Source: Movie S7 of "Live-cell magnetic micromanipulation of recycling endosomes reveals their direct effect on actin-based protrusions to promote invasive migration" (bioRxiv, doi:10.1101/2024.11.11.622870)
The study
The authors use a magnetic tip to move recycling endosomes carrying the trafficking regulator Rab25 inside living A2780 human ovarian cancer cells, and test how endosome position relates to actin and cell shape.

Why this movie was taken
It shows the control condition (FMNL1+/+, non-targeting siRNA) for an experiment depleting the formin FMNL1. Cells migrate in 3D cell-derived matrix. Doxycycline-induced Rab25, expressed from its own gene, carries mCherry and an anti-GFP nanobody that binds microinjected GFP-coated magnetic nanoparticles (GFP-MNPs). Lifeact-iRFP670 reports F-actin. Spinning-disk confocal, six panels. Top: GFP-MNPs (green); brightfield/F-actin merge, where the magnetic tip can appear as a shadow at left; Rab25 (amber, unlabelled in the frame seen). Bottom: F-actin (magenta) with GFP-MNPs (green); F-actin (blue), Rab25 (orange) and GFP-MNPs (green); Rab25 (orange) with F-actin (grey). "+Magnet" labels and coloured arrowheads were added by the authors. Clock in min:s, a frame every 5 s, about 75 min. Scale bar 10 µm. A title card comes first.

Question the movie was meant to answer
When the magnet is applied, does the distribution of Rab25 and nanoparticles change, and do F-actin and the cell edge change or stay the same?

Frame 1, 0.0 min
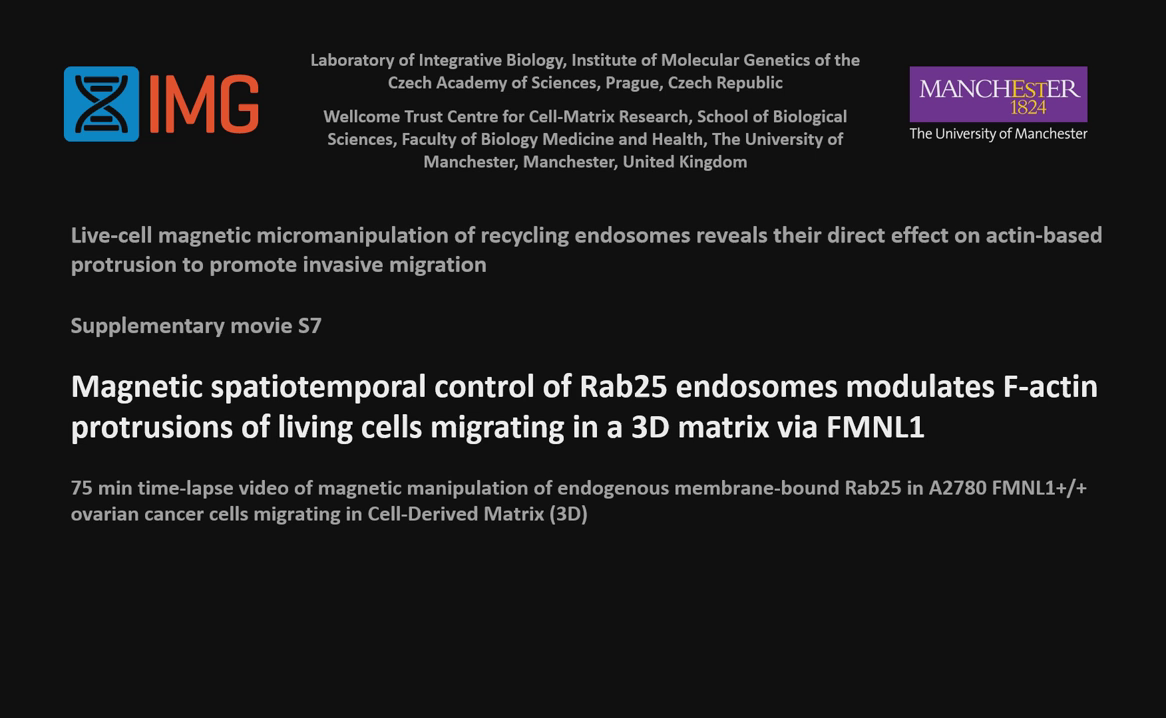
The system is an A2780 ovarian cancer cell migrating through fibrous cell-derived matrix. Rab25, an Rab11-family GTPase, sits in its GTP-bound form on recycling endosomes, which return cargo such as integrins to the plasma membrane. In earlier work on these cells, Rab25 associated with α5β1 integrin and supported long pseudopods in 3D matrix. Motors on microtubules and actin normally set where such endosomes sit. The protrusions themselves are built by actin polymerisation, and FMNL1, a formin, nucleates and elongates unbranched filaments that could push the membrane outward.

Here the nanobody on mCherry-Rab25 captures GFP-coated magnetic nanoparticles, so a magnetic tip can tug on the endosomes and test whether their position is a cause of protrusion rather than a consequence. Rab25 and particles should shift together if the coupling holds; Lifeact would then show whether F-actin and the cell edge follow, probably over minutes if filaments must be newly assembled. Because FMNL1 is present, this cell sets the reference for the depleted one.

No cell is visible yet: the frame is a title card, confirming the FMNL1+/+ condition and stating the authors' conclusion. The starting positions of Rab25, particles and F-actin therefore remain unknown, and that conclusion is still to be tested against the frames.

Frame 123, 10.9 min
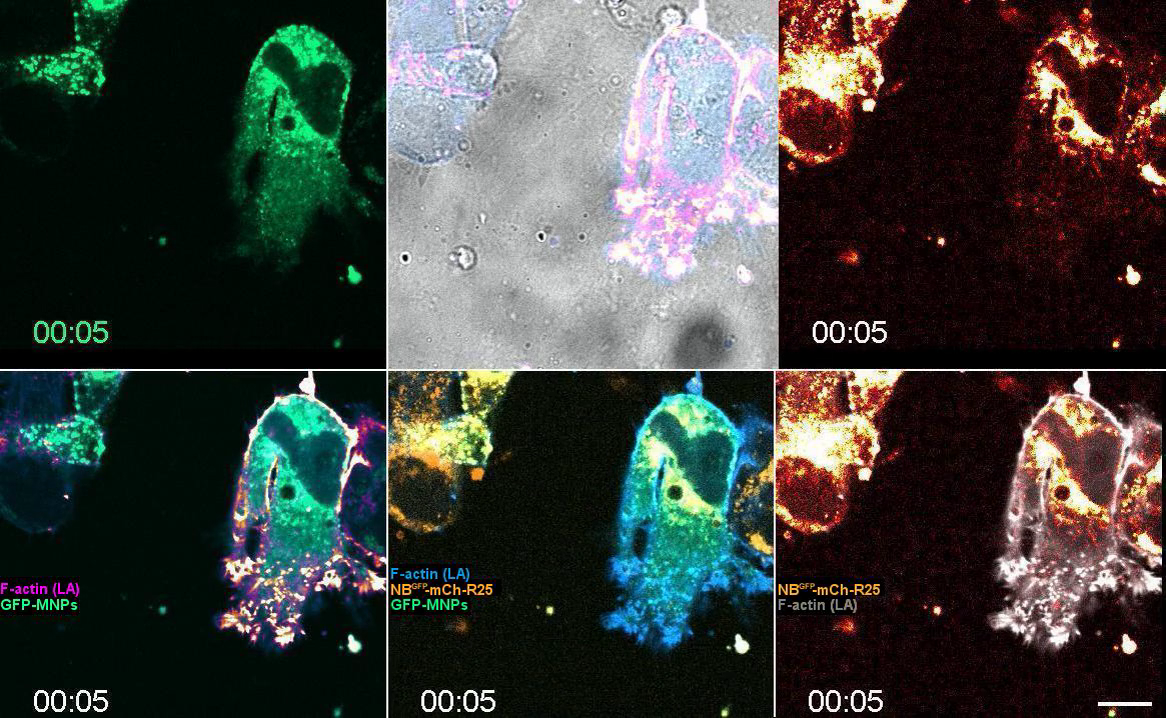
The cell starts out polarised, with F-actin and Rab25 concentrated in different regions. The clock reads 5 s and no magnet label is shown, so this serves as the baseline. At the end nearest the nucleus, Lifeact outlines a smooth, rounded cortex with a short spike, probably a contractile rear with a retraction fibre. At the opposite end it marks a ragged, ruffled edge and many bright clumps, probably the active front, although one frame cannot show direction.

Rab25 is clustered behind the unlabelled nucleus and along its gap-facing side, because the nucleus itself lies against the far flank. About 60% of the Rab25 signal in the cell body is already in its gap-facing half before any pull. Rab25 is sparse in the actin-rich end, as expected if dynein holds recycling endosomes near the centre. GFP-MNPs overlap these clusters, consistent with nanobody capture, but a diffuse GFP signal also fills the cytoplasm, so some particles or free GFP are probably unbound. Some neighbours carry Rab25 with little GFP, probably because they were not injected; this argues against simple bleed-through. F-actin is strong where Rab25 is scarce in this plane, so dense actin does not need a visible local Rab25 cluster.

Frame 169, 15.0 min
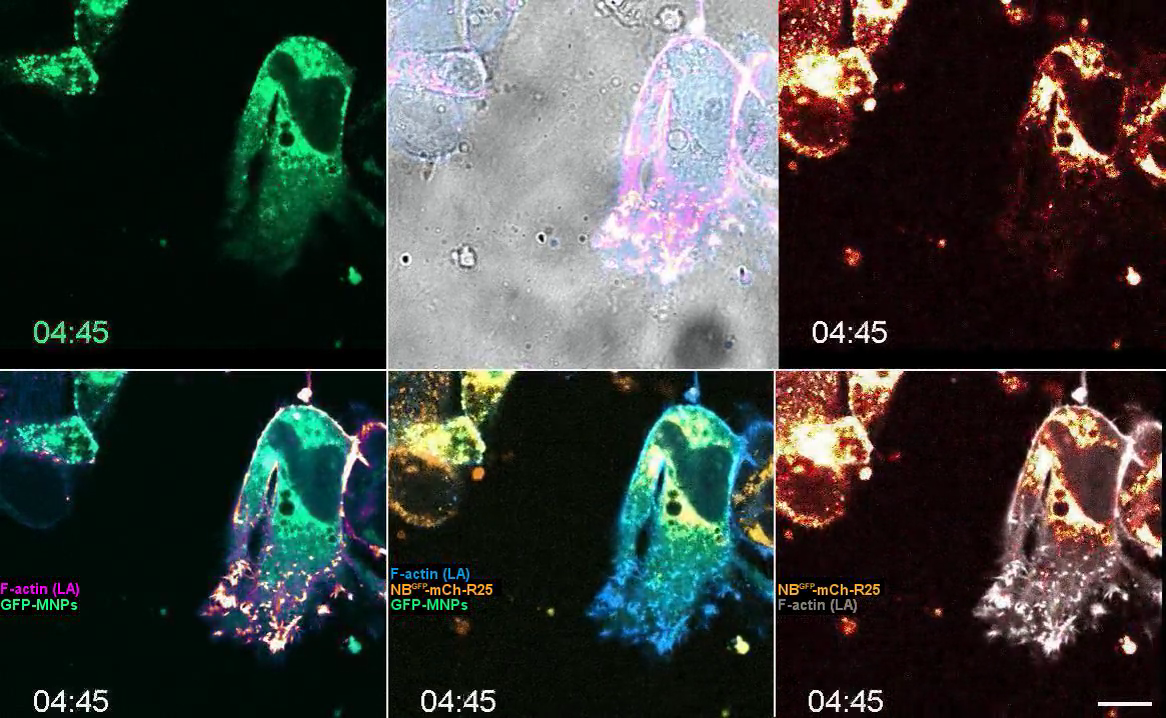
The cell is already migrating without the magnet, which is the baseline any later response must exceed. Its actin-rich end spreads a few micrometres into the cell-free space, mainly on one flank and mostly in the last two minutes. Meanwhile the rounded cortex at the opposite end draws in by roughly 2 µm, leaving a longer, thinner fibre behind, and the neighbours stay put. This supports the earlier front and rear assignment.

At the front, the dense Lifeact clumps give way to finer, more scattered spiky structures, so the network is being remodelled as it spreads. Arp2/3 and formins probably both contribute, but Lifeact cannot distinguish them.

Rab25 and GFP-MNPs stay clustered around the nucleus, with only sparse Rab25 puncta in the front. The edge can therefore advance without a bulk shift of Rab25, although a small delivered pool could still matter. Beside the large vacuole, a smaller one comes into view, possibly macropinocytic or simply moving into focus.

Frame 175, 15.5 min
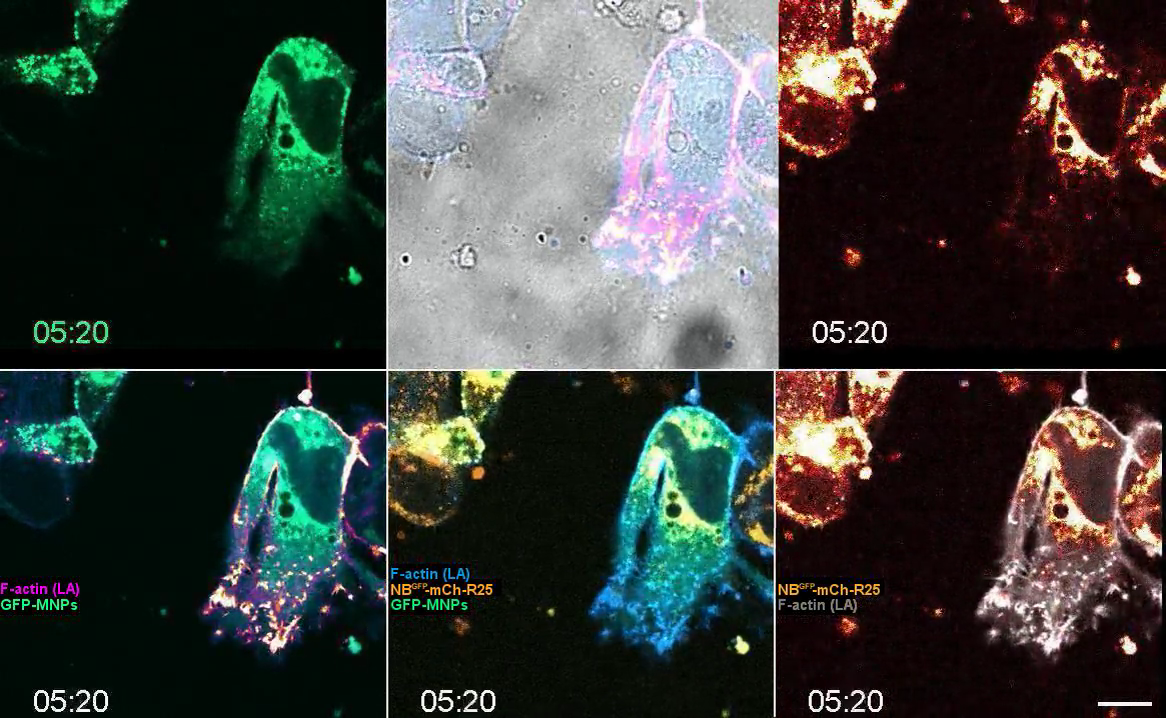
The cell holds its shape over this half-minute of clock time, still with no magnet label, so the interval extends the baseline. The spreading seen over the preceding minutes has no resolvable continuation here: the front outline stays within about a micrometre, and the rear cortex and its fibre hold position. The protrusion is therefore probably advancing slowly or in bursts, and 35 s is too short to tell a pause from slow growth.

Within the front, the Lifeact-rich spikes and clumps change slightly in shape and brightness but mostly keep their places. Their persistence suggests anchored structures, possibly adhesions or matrix contacts, although turnover of filaments inside them would not show.

Rab25 and GFP-MNPs remain clustered around the nucleus with no directional drift. The smaller vacuole stays beside the large one without fusing, so it is a lasting compartment rather than a single-frame flicker.

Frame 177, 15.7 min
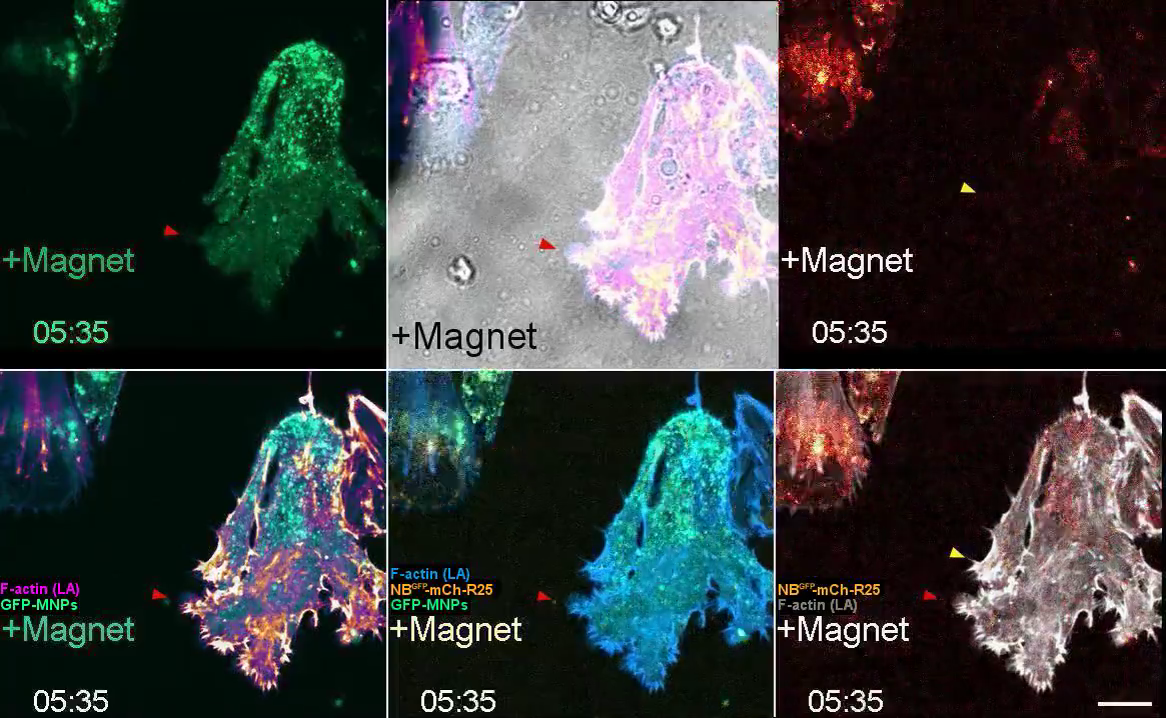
The magnet is now labelled as applied, but this cell is probably being viewed at a lower plane rather than having transformed in 15 s. Its nucleus and vacuole outlines vanish from the fluorescence, a broad, spiky lamella appears about 4 µm beyond the previous front, and a neighbour's rounded nuclear region is replaced by straight F-actin bundles resembling basal stress fibres. Polymerisation is unlikely to build so much lamella this fast, though an unrecorded pause could hide some real growth. The rear cortex and fibre hold position to within about half a micrometre. The tip's shadow already darkens part of the neighbour across the gap, so the magnet is in place, though still far from this cell.

Rab25 is much dimmer here, and it dims equally in the neighbours and in isolated specks outside the cells, so weaker mCherry detection in this frame explains the loss better than endosomes leaving the plane. GFP-MNPs appear as scattered puncta, mostly in the cell body, with no clear particle build-up at the marked edge. No magnetic response can yet be claimed, and this plane becomes the new reference for the cell edge. The earlier front clumps were probably upper-level ruffles or matrix contacts, so that section understated the cell's basal spread.

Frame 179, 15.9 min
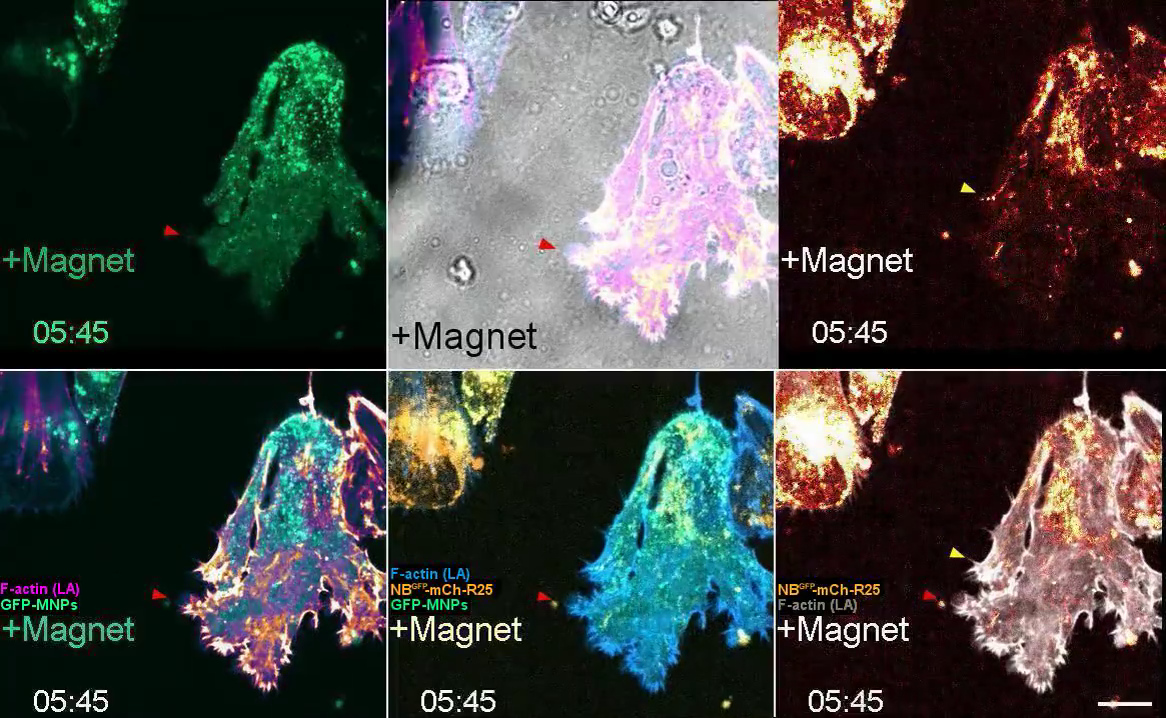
Rab25 has probably not surged onto endosomes in these 10 s; it has become easier to detect. The mCherry signal rises together in this cell, its neighbours and isolated specks outside the cells, while Lifeact and GFP-MNPs barely change and the focal plane looks the same, so a detection or display change fits best.

What is now visible is Rab25's distribution: dense clusters and streaks on the gap-facing side of the cell body, a line of puncta along the flank reaching the actin-rich tip at the authors' arrowhead, and a few short, elongated structures in the lamella. The lined-up puncta are probably endosomes or tubules along microtubules. They may have been there undetected. About two thirds of the body's Rab25 lies in its gap-facing half, the same share as just before the magnet label, and no GFP-MNP build-up appears at the flank tip, so magnetic delivery is not shown.

F-actin and the cell edge hold still, making this the better reference for Rab25.

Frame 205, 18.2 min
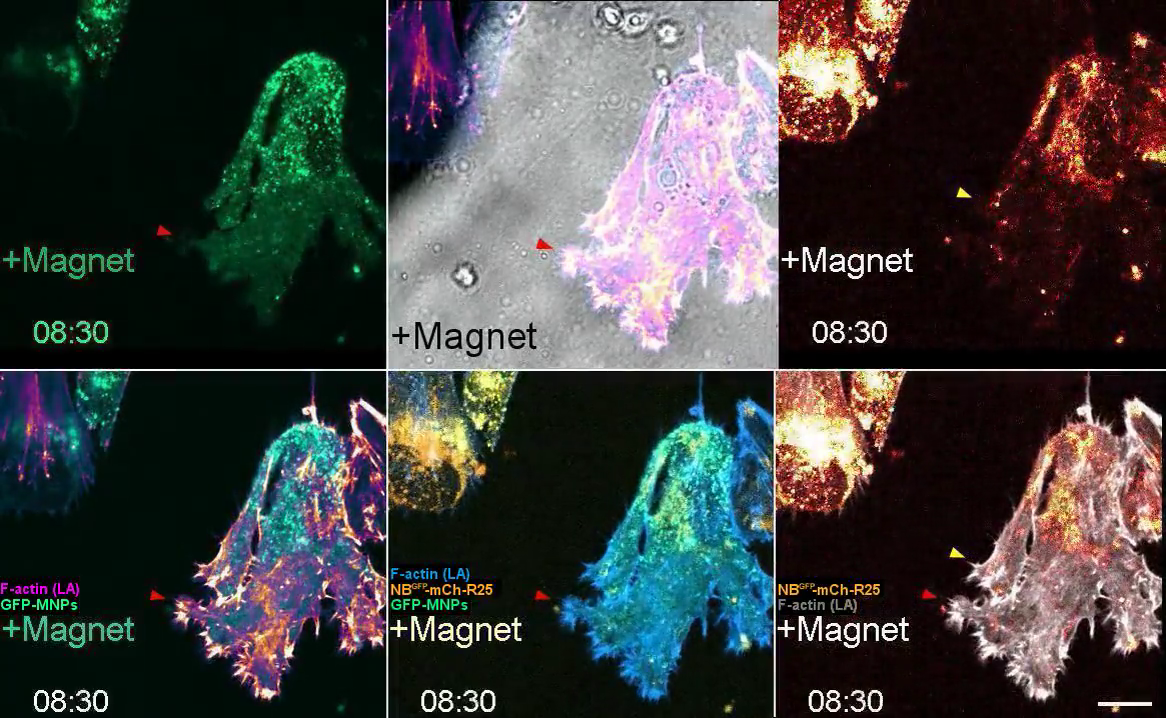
The magnetic tip moves further over the neighbour across the gap, and this cell extends the lobe facing the gap. The tip's shadow was already on that neighbour when the label appeared and roughly doubled in area within about two minutes, so the field has probably strengthened over this interval.

The marked lobe extends by roughly 1.5 µm relative to the surrounding matrix, while the rear cortex moves by less than half a micrometre. Lifeact stays strong in spikes along the front, with no abrupt new accumulation. Actin assembly probably pushes the lobe out, but this is no faster than the front spread during the two to three minutes before the magnet, so a magnetic effect is not needed to explain it.

Most Rab25 and GFP-MNPs remain in the cell body, and Rab25's share in the gap-facing half is unchanged. The line of Rab25 puncta along the flank breaks into scattered spots, a few near the marked lobe and flank tip, which suggests traffic along microtubules or a small pulled pool. Without a matching particle build-up at the lobe, magnetic delivery remains possible rather than shown.

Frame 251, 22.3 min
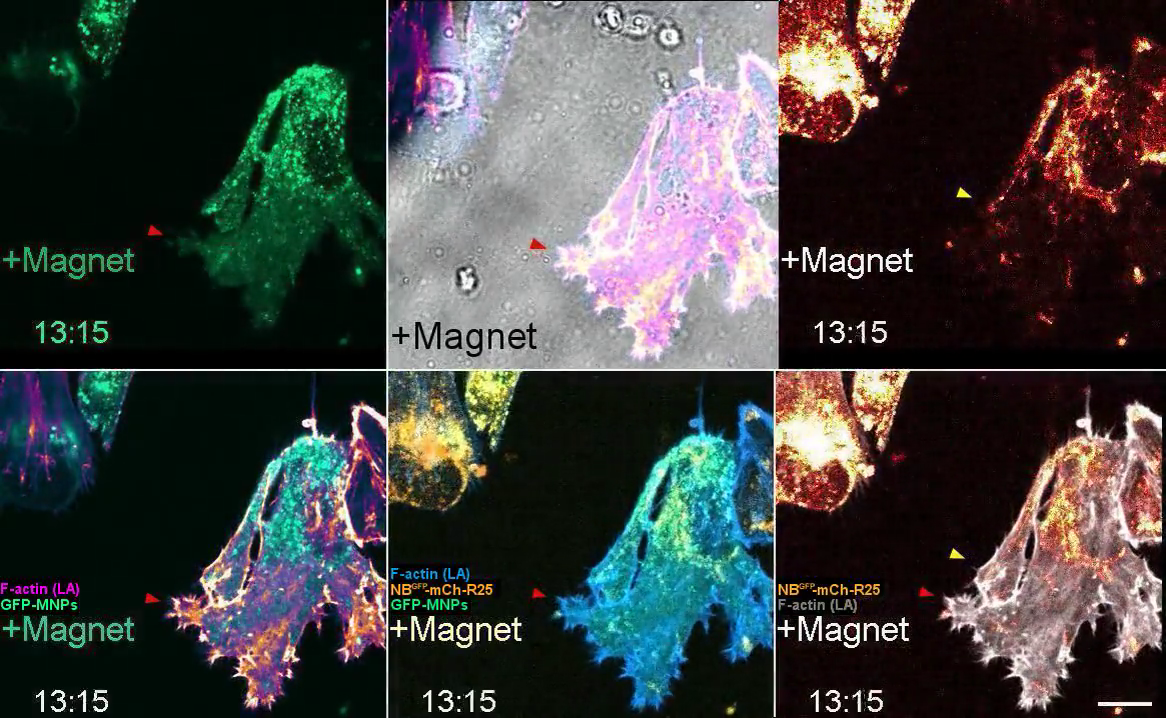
The cell keeps migrating slowly while its Rab25 pool stays mostly central. Over almost five minutes, the marked lobe advances by roughly 1.7 µm, the lobe pointing away from the rear gains about 1 µm although the authors did not mark it, and the rear cortex draws in by about 1.3 µm. Advance on the side not facing the tip, at a pace no faster than before the magnet, suggests ordinary actin assembly in front and contraction behind. Lifeact brightens along the slit and the base of the flank strand, probably where actin bundles bear tension, and in the marked lobe as it fills with spikes.

Rab25 forms denser bands around an emerging nuclear void and a more continuous streak down the flank toward its tip, but its share in the gap-facing half does not rise. GFP-MNPs show the same void and the neighbour's stress fibres fade, so a slightly higher focal plane explains at least part of the change. Few GFP-MNPs reach the front.

The tip's shadow recedes gradually but still covers the neighbour's outer edge at the end, so the pull is probably weakening rather than absent.

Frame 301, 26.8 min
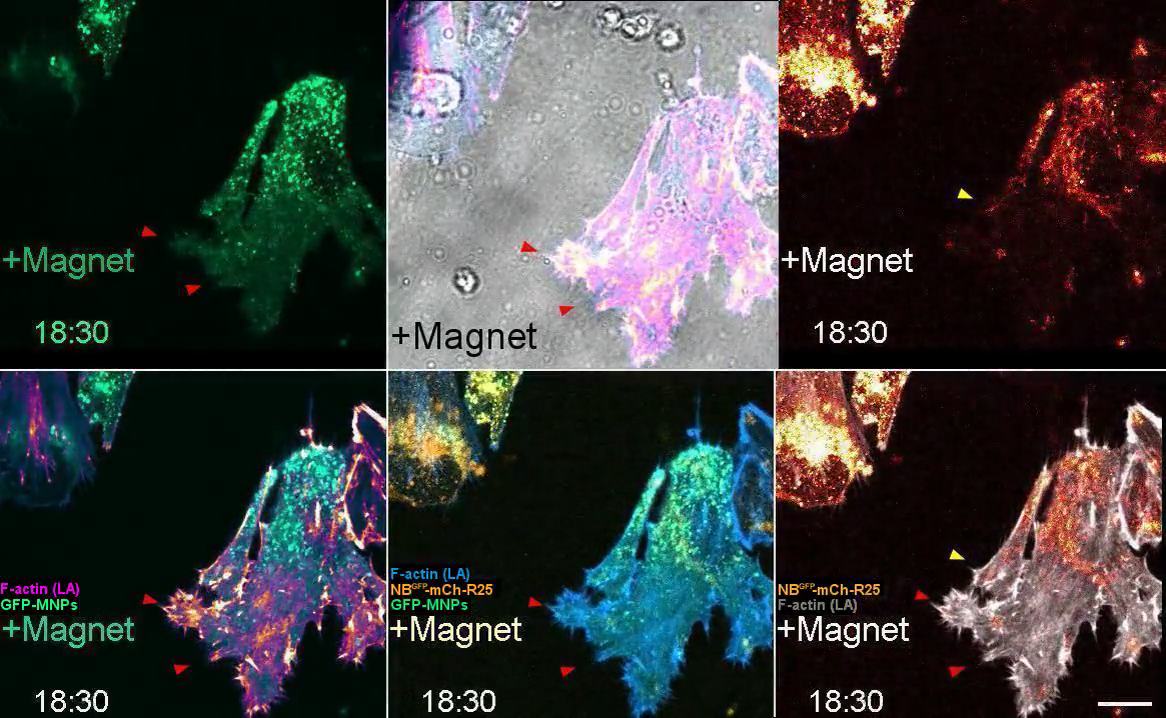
The cell reshapes its front without opening a clear new protrusion, while its rear continues to retract. A small spiky point was already present in the concave stretch between the two front lobes; when the authors mark it with a second arrowhead at about 15:10 its spikes are thinning, and its edge slips back by about half a micrometre. Local actin turnover probably explains this. The first marked lobe gains less than a micrometre but becomes denser in Lifeact-rich spikes. The unmarked lobe pointing away from the rear extends by at least 1.5 µm, so the clearest outgrowth is not on the side facing the tip. The rear cortex draws in by roughly 2 µm.

Rab25 and GFP-MNPs do not visibly gather at the second marked site. Most stay around the nucleus, and the tip's shadow keeps withdrawing across the neighbour.

In the last minute Rab25 dims and its flank streak breaks up, while the neighbour's stress fibres sharpen. A lower focal plane or weaker mCherry detection probably explains this better than endosome loss. Focus could also explain why the flank strand now seems separated from the cell body at its rear end, though real detachment is possible.

